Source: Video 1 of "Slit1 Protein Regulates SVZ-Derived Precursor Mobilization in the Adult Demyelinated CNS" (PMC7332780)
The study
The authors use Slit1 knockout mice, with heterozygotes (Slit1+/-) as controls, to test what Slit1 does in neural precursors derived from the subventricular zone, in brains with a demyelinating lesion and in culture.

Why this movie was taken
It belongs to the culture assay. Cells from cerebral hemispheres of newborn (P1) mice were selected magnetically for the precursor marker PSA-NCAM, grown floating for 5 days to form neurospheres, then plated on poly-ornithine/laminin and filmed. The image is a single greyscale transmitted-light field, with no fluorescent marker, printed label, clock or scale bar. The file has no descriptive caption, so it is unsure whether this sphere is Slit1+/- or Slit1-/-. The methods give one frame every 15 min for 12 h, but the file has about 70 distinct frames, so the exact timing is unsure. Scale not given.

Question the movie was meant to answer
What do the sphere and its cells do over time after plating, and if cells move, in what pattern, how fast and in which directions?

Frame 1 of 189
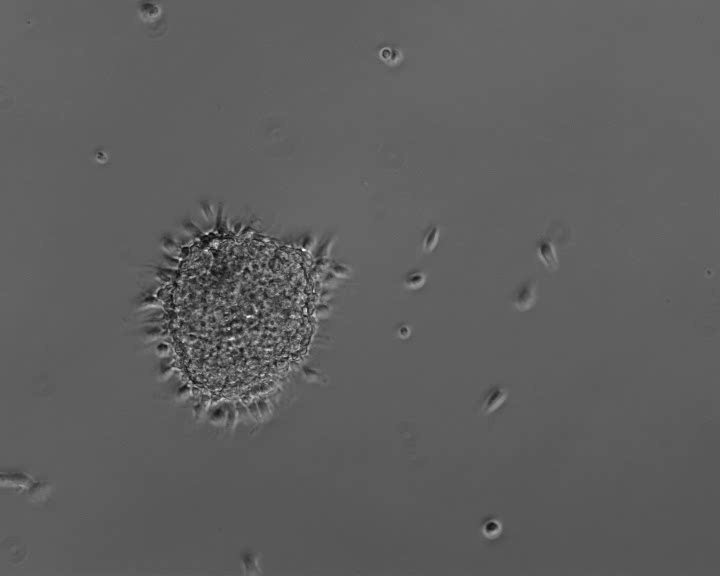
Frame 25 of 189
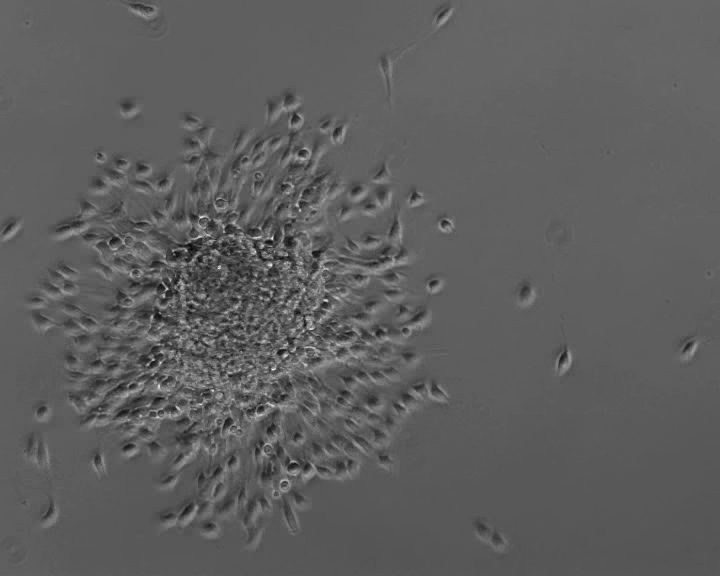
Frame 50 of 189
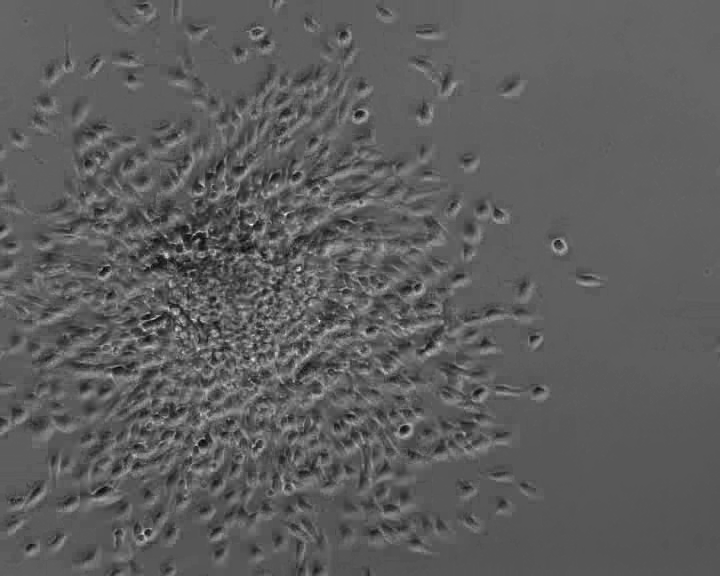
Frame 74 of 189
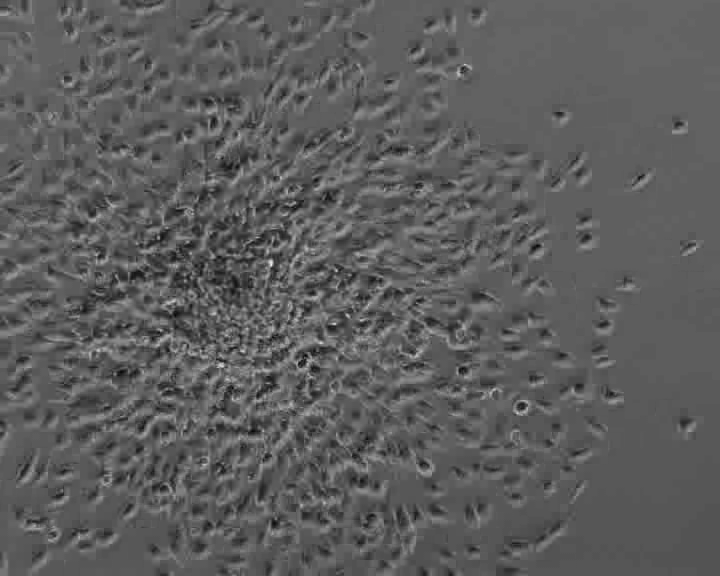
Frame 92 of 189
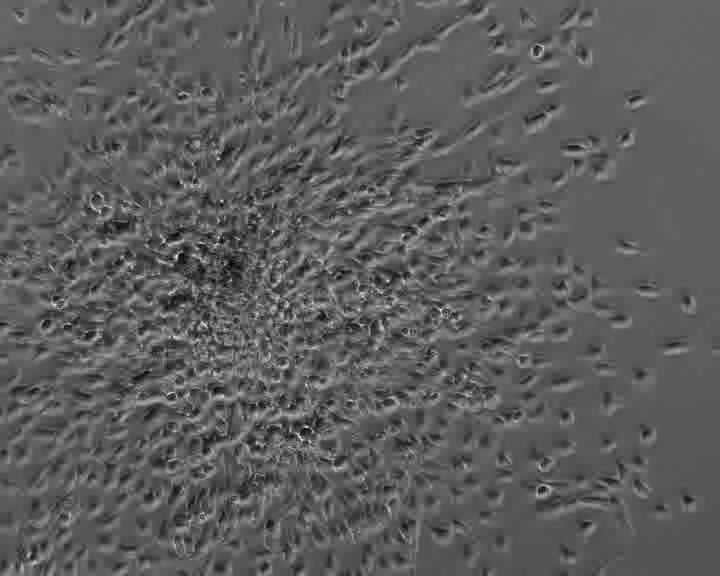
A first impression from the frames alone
Isolated loose cells barely change position while sphere emigrants travel far outward on the same substrate. Seen: several loose cells on the open side keep nearly the same place. One lies level with the core, one sits just outside the upper part of the early halo, a small one stays close to the rim until the front arrives, and the low one that rounds and becomes a pair stays put. One drifts sideways and one moves toward the sphere. Over the same frames the halo front advances by close to a sphere diameter. Inference: sustained outward travel may need a crowd, neighbour contact or a sphere-derived cue, rather than following from laminin-driven motility alone. The loose cells would then be an internal control showing weak unguided dispersal. Alternatives are a different or less healthy cell type, or weaker attachment. The notes mention only their varied directions.

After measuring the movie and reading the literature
Most loose cells move, but rarely far outward
Beside one ball of newborn-mouse neural precursors, 7 of 11 tracked loose cells moved 28-89 pixels and 4 stayed nearly still, but none went as far as the spreading edge (115 pixels) and only 3 moved outward, so the contrast is real although 'barely move' is too strong and its cause is untested.

What could not be tested comes first. The cause of outward travel, the identity of the loose cells and an unselected sample of emigrants are out of reach in these films. My automatic front tracks also fail a control: they give 53 px net in eight intervals while the edge moves about 104 px. I therefore make no claim that front and loose cells are equally persistent.

Frames 1-33 contain ten distinct images. The halo edge advances about 115 px in nine intervals, roughly half the starting diameter. Of eleven loose tracks, seven move 28-89 px and four are nearly static. One of the four was already round in frame 1 and divides, one is a small unspread body, one spread cell is parked and one jitters. The words 'barely change position' thus fit four of eleven.

The contrast itself holds. None of the eleven reaches 115 px, though some tracks are short. Only two of nine ever cover, in five intervals, the 65 px that the edge covers. Three of eleven move outward and five inward. As a group they step 9.5 px per interval against 15.7 at the front, or 11.5 once still objects are removed. Hand-read leading cells step 20-27 px. Part of this gap is selection, because cells that never left the sphere are not counted.

The companion films weaken a strict need for neighbours but do not settle it. In the other sphere film one of four tracked loose cells goes 120 px. Among sparse dissociated cells with no sphere in view, 404 of 764 nine-interval windows move, yet only 20 reach 115 px. With no detected neighbour within 40 px, 3 of 101 do; within 60 px, none of 19, though two reach 65 px. So long travel without close neighbours happens, but it is rare, and sparse is not the same as alone.

The source paper plots dissociated-cell speeds of about 170-220 um/h (Figure 6C) and says spheres were used to induce radial migration. It makes no loose-versus-emigrant comparison. The nearest paper I opened reports that precursors in chains move faster than lone ones with unchanged efficiency. Neurosphere neuroblasts also scatter in all directions without a guiding field, and neural crest explants disperse by contact repulsion.

My reading, at 0.65, is mixed motile and halted loose cells without shared direction, beside a selected front spreading from a crowd. A crowd effect on speed or direction remains plausible at 0.45. The finding is real in part, overstated, ordinary, and open as to cause.

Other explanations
1) Travel needs neighbours or a sphere cue (first reader). For: 0 of 11 reach 115 px, 7 of 9 never reach 65 px in 5 intervals, 3 of 11 outward, long travel rare among well-separated cells. Against: A, H1, Video 2 cell p, and 3 of 101 windows in Videos 3/4 with no neighbour within 40 px travel that far or close to it. Strict requirement 0.1; a crowd that raises speed or direction 0.45. These can overlap with the best explanation.
2) Selection: the front contains only cells that left. Still windows 0.00 front, 0.26 loose. Does not explain direction. Contributes, 0.75.
3) Other cell type or poor health. For: B and G. Against: A and D divide; paper reports 90-94% PSA-NCAM+. No marker. 0.3 for some cells.
4) Artefact (repeats, drift, codec). Repeats removed; static bodies stay within a few px. 0.03.

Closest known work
Nearest: PMC13542502 (passages opened): OPCs in neuroblast chains of V-SVZ cultures move faster than OPCs alone, as also seen for neuroblasts, with net/path efficiency unchanged. Same contrast, lone cells slower than grouped ones; differs in Matrigel, chains and identified cell types.
PMC7332780 (source, passages and Fig 6 opened): isolated cells on the same substrate migrate at plotted speeds; no side-by-side comparison.
PMC4333314 (passages opened): neurosphere neuroblasts without an electric field scatter in all directions; a field directs them without changing speed. Different cue.
PMC4552721 (passages opened): neural crest explants disperse by contact inhibition of locomotion. Different cells.
PMC4058079 (passages opened): contact repulsion and cancer-spheroid invasion. More distant.
PMC8766310 (abstract opening only): contact repulsion in OPC tiling.
Left as new: only the unplanned side-by-side comparison on laminin in one Slit1 sphere film.

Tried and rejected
Raw frame timing: frames repeat. My earlier claim of equal persistence: withdrawn, because the front linker fails its control. Velocity-predicting linker: front straightness 0.76, plain linker 0.49. Full hand tracking of front cells: tried in three sectors, but crossing cells prevent an unselected sample. Isolation filter at 60 px: only 19 nine-interval windows, too few. um/h conversion: no scale; 73 distinct images would fit 12 h at 10 min rather than the stated 15 min. Attraction to the sphere: few cells, not repeated. Genotype comparison of Videos 3/4: no labels, debris counted.

